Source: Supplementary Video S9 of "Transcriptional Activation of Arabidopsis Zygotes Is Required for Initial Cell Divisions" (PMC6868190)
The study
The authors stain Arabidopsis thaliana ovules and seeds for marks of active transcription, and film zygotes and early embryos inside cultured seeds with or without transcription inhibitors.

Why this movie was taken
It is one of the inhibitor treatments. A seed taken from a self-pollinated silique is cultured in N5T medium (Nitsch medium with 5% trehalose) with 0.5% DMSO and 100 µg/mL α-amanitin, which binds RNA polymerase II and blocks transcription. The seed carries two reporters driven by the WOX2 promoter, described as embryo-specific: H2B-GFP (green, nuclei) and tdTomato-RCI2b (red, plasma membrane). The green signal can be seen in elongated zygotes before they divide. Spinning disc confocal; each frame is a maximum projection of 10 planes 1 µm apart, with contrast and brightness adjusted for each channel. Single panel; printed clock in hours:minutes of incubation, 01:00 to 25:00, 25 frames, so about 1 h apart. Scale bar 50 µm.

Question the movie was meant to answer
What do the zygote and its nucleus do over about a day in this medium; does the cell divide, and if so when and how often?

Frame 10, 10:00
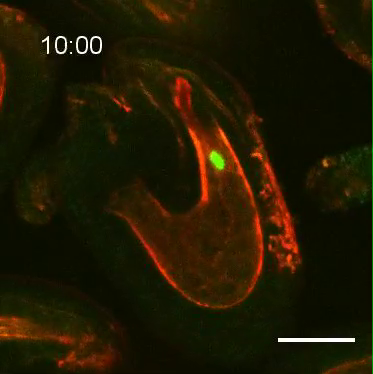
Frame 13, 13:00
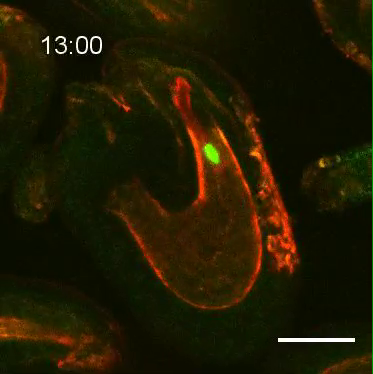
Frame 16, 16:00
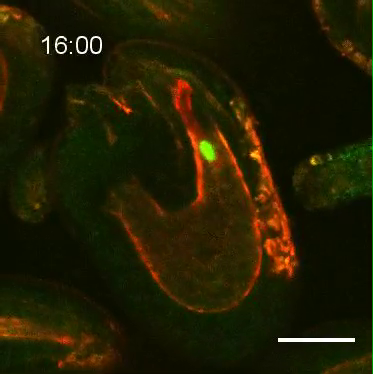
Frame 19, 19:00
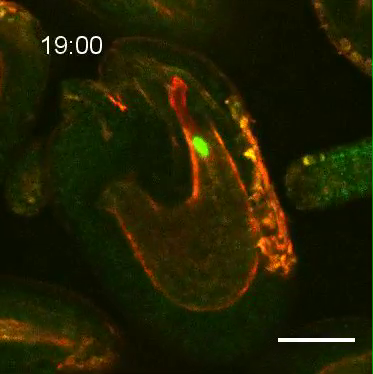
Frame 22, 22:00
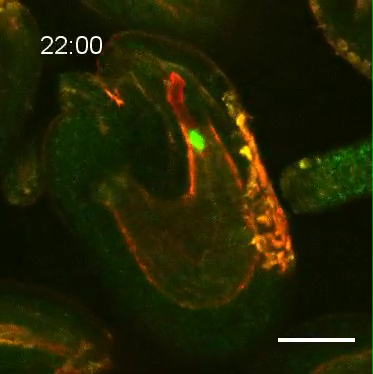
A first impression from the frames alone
The arrested zygote's nucleus backs away from its apical site toward the base instead of holding position. Seen: the nucleus keeps its distance from the micropylar finger until about 08:00, then comes steadily closer. By 25:00 it is roughly 15 µm nearer, with most of the travel before 16:00. It stays one smooth oval with no mitotic figure at any hourly time point. Established: the Arabidopsis zygote nucleus normally moves apically and divides there. Inference: keeping the nucleus apical may be an active state that needs short-lived gene products, separate from the block to mitosis. A delay of several hours followed by a gradual drift fits depletion of a stored product. Tip shrinkage, a growing vacuole or seed deformation could also cause it.

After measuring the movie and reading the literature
An arrested plant zygote's nucleus slides back
In one Arabidopsis fertilized egg that failed to divide in a drug that blocks gene transcription, the nucleus stayed put for about 8 hours and then moved some 15 µm back toward the cell's anchored base; the cause is untested, and the one comparable zygote arrested by another transcription blocker did not do this.

Two tests the interpretation needs cannot be run here: a zygote arrested with transcription intact, and 3D tracking of the true zygote tip. The one test that could be run, a second arrested zygote with transcription blocked, came out against it. What follows rests on one zygote.

A normal Arabidopsis zygote elongates with its nucleus travelling apically. In this α-amanitin seed it is not seen to divide, and the first reader noticed the nucleus coming back toward the base.

That observation is sound. The nucleus stays 47-49 µm from the red micropylar finger until 08:00, then closes to 36 µm at 16:00 and 32 µm at 25:00. The finger keeps its spacing from the right wall and loses 4 µm to the inner bend, while the nucleus gains 8 µm of distance from that bend. Registration on these three landmarks leaves 15.5 µm of movement, and the far edge of the nucleus retreats too. Drift and saturation do not explain it; tilt in depth could explain part. The nucleus looks like a single oval, but its interior is saturated.

The interpretation fares worse. A zygote arrested in 500 µM triptolide, the inhibitor treatment with more arrest, shows no retreat from 03:00 to 27:00. So retreat occurs in 1 of 2 trackable arrested zygotes, and the two differ in drug. Before dividing, the amanitin zygote of S10 shows a brief 5 µm shift toward the micropyle, then moves about 12 µm away; S8 shows no retreat. This speaks against the idea that blocked transcription alone causes the retreat, without refuting it.

Nucleus alone, or apical cytoplasm as well? The brighter red zone around the nucleus continues to end 12-16 µm beyond its centre from 05:00, suggesting shared movement. In fixed coordinates the edge retreats only 5-9 µm, depends on threshold and does not correlate with nuclear position. The red marker also labels the embryo sac, so the tip is unresolved. I lean to loss of polarity, turgor or vacuole order in one stalled zygote; this is inference. Large apical vacuoles in sgr2 and vti11 zygotes are a known disturbance that might displace a nucleus.

The paper prints three frames of this movie in Fig. 3g, where the shift is visible, but discusses division and arrest only. Seven searches found no report of such a retreat; key papers on zygote actin and vacuoles were not opened. The decisive step is 3D nuclear and tip tracking across the authors' 13 arrested amanitin and 51 arrested 500 µM triptolide embryos, using those still at the zygote stage, with a transcription-intact arrest beside them. Flavopiridol would be a poor control, since it also inhibits transcriptional kinases (established knowledge).

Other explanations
(1) Short-lived gene products hold the nucleus apical and run out (first reader), about 0.12. For: onset after about 8 h, gradual. Against: the S6 zygote in 500 µM triptolide, the condition with more arrest (51/86, versus 13/59 in amanitin), shows nucleus to inner bend 47.1 to 44.6 µm and nucleus to micropylar integument 63.5 to 70.1 µm from 03:00 to 27:00, no retreat; 23/59 amanitin embryos divided normally, so the block may be incomplete. Its required test, arrest with transcription intact, cannot be run here. (2) Apical vacuole enlargement or actin failure as the specific mechanism, about 0.2. For: sgr2/vti11 zygotes have abnormally large apical vacuoles. Against: neither is labelled here. (3) Seed deformation or z tilt giving most of the movement, about 0.12. For: finger to bend shortens 4 µm, registered scale falls to 0.95, residuals up to 2.9 px (1.9 µm), sac and surrounding tissue deform. Against: nucleus to bend lengthens by 8 µm in the same period. (4) Tracking, drift or saturation artefact, under 0.03. (5) Consequence of prolonged cell-cycle arrest from any cause, about 0.08; not testable, since the flavopiridol example of Fig. 3b is already multicellular.

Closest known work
Nearest opened: PMC6868190 (source): same movie, arrest reported, nuclear retreat pictured in Fig. 3g but not described. Next: PMC10739889 (opened, passages): in normal zygotes the nucleus migrates apically during elongation, vacuole basal, sgr2/vti11 have large apical vacuoles; no transcription block and no late retreat in the passages read. PMC10095797 (opened, passages): LatB disrupts zygote F-actin, citing Kimata 2016; with oryzalin the nucleus fails to divide; no basal retreat in the passages read. PMC4807781 (ZAR1; search abstract only, not opened): asymmetric zygote division disturbed genetically. Kimata 2016 and 2019 (PNAS) and the recent zygotic-activation transcriptome study cited by the source were not opened. Left as new: one description of a late basal retreat of an undivided zygote's nucleus in α-amanitin, without a cause. Searches 27-29 and 33-36 (7) returned no report of it.

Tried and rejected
First nuclear tracker clipped the nucleus and jumped to bright surface material at frame 20; replaced by a moving window. S6 frame 1 mistracked (start position wrong); S6 used from frame 3, and its wall-top landmark gives 8.0 to 11.7 µm. S7 landmarks matched at only 0.28-0.51; its micropyle distance, 66 to 72 µm, is not counted. S8 and S10 landmark scores (0.76-0.93) are weaker than in S9. Cap-edge proxies for the zygote tip conflict, so tip retraction is not claimed. Viewing the folder other6 was refused; S3 and S4 not seen as movies.

